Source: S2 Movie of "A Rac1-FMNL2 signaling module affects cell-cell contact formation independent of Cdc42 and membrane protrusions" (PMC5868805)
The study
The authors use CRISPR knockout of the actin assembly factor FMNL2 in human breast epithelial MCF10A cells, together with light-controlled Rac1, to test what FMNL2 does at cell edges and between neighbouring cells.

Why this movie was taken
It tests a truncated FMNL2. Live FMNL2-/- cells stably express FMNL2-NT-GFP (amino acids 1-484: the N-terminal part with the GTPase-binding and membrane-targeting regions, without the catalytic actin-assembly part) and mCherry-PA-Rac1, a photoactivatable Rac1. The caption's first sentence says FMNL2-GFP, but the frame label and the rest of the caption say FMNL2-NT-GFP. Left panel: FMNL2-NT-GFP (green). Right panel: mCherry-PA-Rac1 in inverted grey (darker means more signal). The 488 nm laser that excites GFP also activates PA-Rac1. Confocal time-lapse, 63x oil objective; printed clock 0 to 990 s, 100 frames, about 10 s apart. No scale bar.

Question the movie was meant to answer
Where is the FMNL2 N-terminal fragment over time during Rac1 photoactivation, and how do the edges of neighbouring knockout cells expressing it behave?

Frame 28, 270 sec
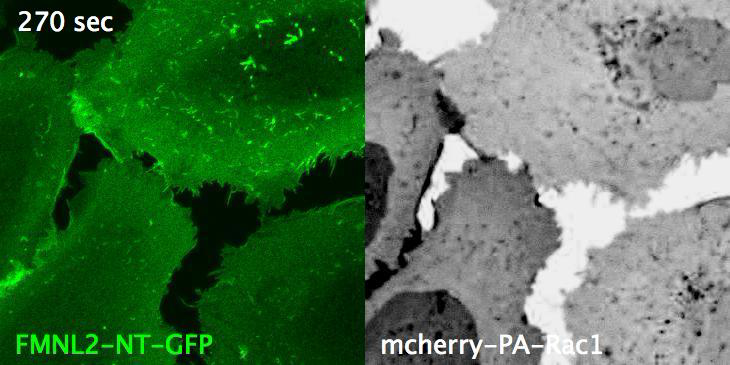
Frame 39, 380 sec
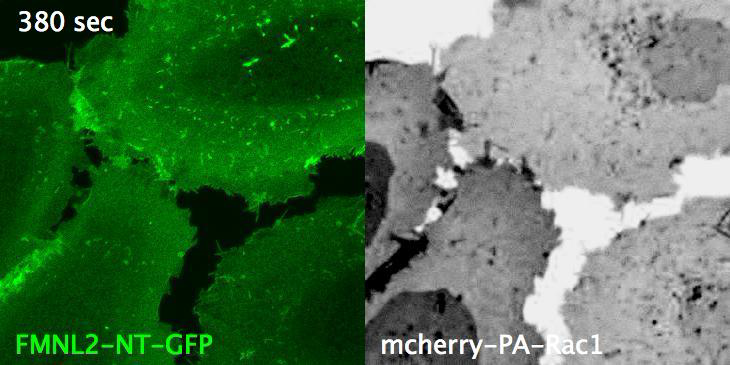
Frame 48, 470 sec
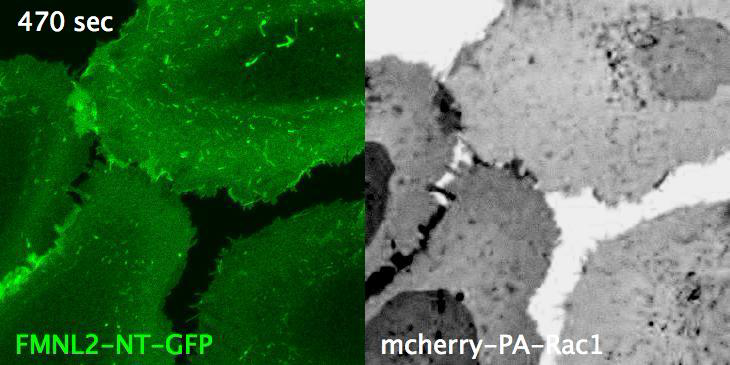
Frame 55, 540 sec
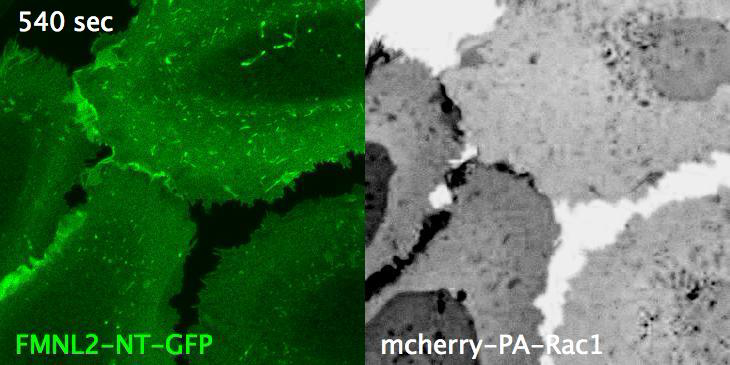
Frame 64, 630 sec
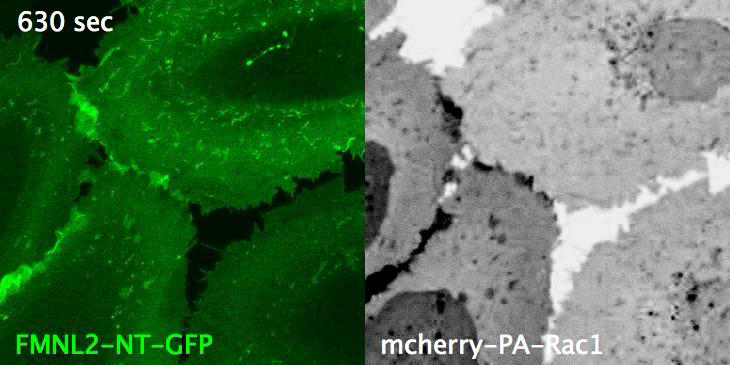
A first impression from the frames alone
Contacts on opposite sides of the cell group seem to seesaw: one side opens while the other closes. Seen: after the early phase when all gaps shrink, the two sides tend to change in opposite directions. At about 210-310 s the upper and lower-right cells are linked while the left pocket is wide. At about 360-380 s the left pocket closes as that link parts. At 660-720 s the right seam forms while the left three-way hole grows. At 870-970 s the left hole shrinks while the seam unzips beside the pocket. Inference: the shared upper and lower cells may have limited membrane, tension or actin to spend, so gain at one contact costs another. Alternatively, simple bodily displacement of the shared cells transfers gaps across the group. The notes describe each side separately and do not link them. This is one field, the sites were chosen after viewing, and the first 180 s do not fit the pattern.

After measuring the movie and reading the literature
Two gaps alternate briefly; no link shown
In one field of breast epithelial cells with light-activated Rac1, two gaps between neighbouring cells opened and closed in opposite directions for about two swings, but in only one of eight measured intervals did the one cell touching both gaps clearly move its two edges in opposite directions, so a trade-off between contacts is not shown.

The deciding tests are missing: no contact was ablated, tension was not measured, and no second field of these cells is available. What follows concerns one pair of gaps in one field.

Light-activated Rac1 pushes these cells to spread and meet. The first reader noticed that a gap at the left three-way point and a gap between the upper and lower-right cells seemed to take turns.

The alternation is partly there. Over frames 20-98 the detrended areas are anticorrelated, r = -0.75 for the inner seam and -0.59 for the whole seam. This is uncommon in the field: 10 of 631 distant gap-window pairs are as negative as -0.59. But the pair and window were picked for alternation, the series holds about two swings, and over the whole movie, allowing for seam position, p = 0.25. Both gaps shrink together before 170 s and at about 810-880 s.

For the cause, I asked whose edge moved. The lower cell does not border the seam, so only the upper cell touches both gaps. In 8 measurable intervals its two edges were clearly opposed in one, weakly or inconsistently in three, and not opposed in four. The clear case, 190-310 s, is striking: the left corner withdrew 11-16 px while the seam lamella advanced 12 px. Neighbouring stretches of that margin hardly moved, so the advance was local. The last seam opening was withdrawal of the lower-right edge, and the second left opening was mostly, not wholly, on the left cell's side. Rigid movement is excluded for the shared cells, whose nuclei shifted about one pixel.

Some measurements go against me. The upper cell's left edge anticorrelates late with another seam stretch, x 305-345, at -0.83 to -0.93 on three lines, with only 12 frames. The top bay also ran opposite to the left hole early on. So a weak coupling through the upper cell or the contacts remains possible.

My reading is that several margins protruded and retracted locally and were out of phase for a while; their independence is inferred. The paper's statement that this fragment does not rescue contact formation fits unstable contacts. All its figures were opened; Fig 2F shows this field at four times, and alternation is not discussed. The nearest known case is local lamellipodia closing a three-cell gap in endothelium (PMC4320108). Competition between protrusions is known in single cells. Only the alternation, seen once, is left as new. The other two movies do not offer a fair test.

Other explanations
1. Shared tension, membrane or actin budget in the upper cell (about 13%). For: first swing, 1 of 8 intervals clear and 3 of 8 weak; late anticorrelation with x 305-345; mechanism known in neutrophils (PMC4900667). Against: 4 of 8 intervals not opposite; the last seam opening was by the lower-right cell; both gaps shrink together at times. At 190-310 s neighbouring stretches of the seam margin hardly moved (+0.2 and -1.3 px), so the advance was local, which a budget model neither requires nor forbids.

2. Passive mechanical transmission between contacts (about 15%). For: the unusual anticorrelation and a dark rim retracting from the late hole. Against: no consistent lag (-3 to +4 frames) and no shift of nuclei. Needs ablation; not excluded.

3. Rigid displacement or stage drift (about 3%). Against: shared cells' nuclei moved about 1 px while edges moved up to about 16 px.

4. Segmentation of thin or out-of-focus lamellae (about 4% as whole cause). Against: signs hold at thresholds 195, 205, 215 and both channels show the gaps. For: thin margins could not be assigned to cells by brightness.

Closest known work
Nearest: PMC4320108 (opened). Endothelial lamellipodia protrude and withdraw locally; a three-cell gap opens by recoil and lamellipodia close it. Same: transient three-cell gap, local lamellipodia. Differs: endothelium, thrombin; no link between two gaps in the passages read. Left as new: only the alternation of two gaps, seen once.

PMC5868805 (source, opened). Same movie; impaired contact formation, no coupling between gaps.

PMC7815704 (opened). Small 1-5 um intermittent lamellipodia, locally autoregulated, close endothelial gaps. Differs: endothelium, VE-cadherin.

PMC4900667 (opened). Membrane tension lets protrusions in one cell compete. Same: proposed mechanism. Differs: neutrophils and modelling, no contacts.

PMC13279283 (opened). Local opto-Rac activates Rho at the opposite side of the cell. Differs: local activation, mainly single HL-60 cells; here Rac1 is activated across the field.

PMC6119192 (search result only). Oscillating junction-based lamellipodia in vivo.

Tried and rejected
Rejected explanations: rigid motion; a budget shared through the lower cell, which does not border the seam.

Rejected argument of my own: I had used the opposite correlation signs of neighbouring seam stretches at 190-310 s (+0.65, +0.96 against -0.95) as evidence against a cell-wide budget. A check shows those neighbours moved only +0.2 and -1.3 px, so the high r values reflect tiny slow trends. I withdraw it.

Also corrected: 'the same-cell relation disappears after the first swing' holds only for x 250-305, not for x 305-345.

Other gap pairs: left three-way hole x pocket, lower seam and top bay give detrended r 0.18, 0.12, -0.08. In frames 20-45, raw, the top bay also runs opposite to the left hole (-0.76), so the first swing is not specific to the seam.

Failed measures: assigning pixels to cells by brightness; S1 late three-way hole at two thresholds; S3 areas, threshold and blank-frame problem. Line profiles missed the left gap in some frames, and the 650-720 s seam shifts rest on the few columns still open, so they are biased.

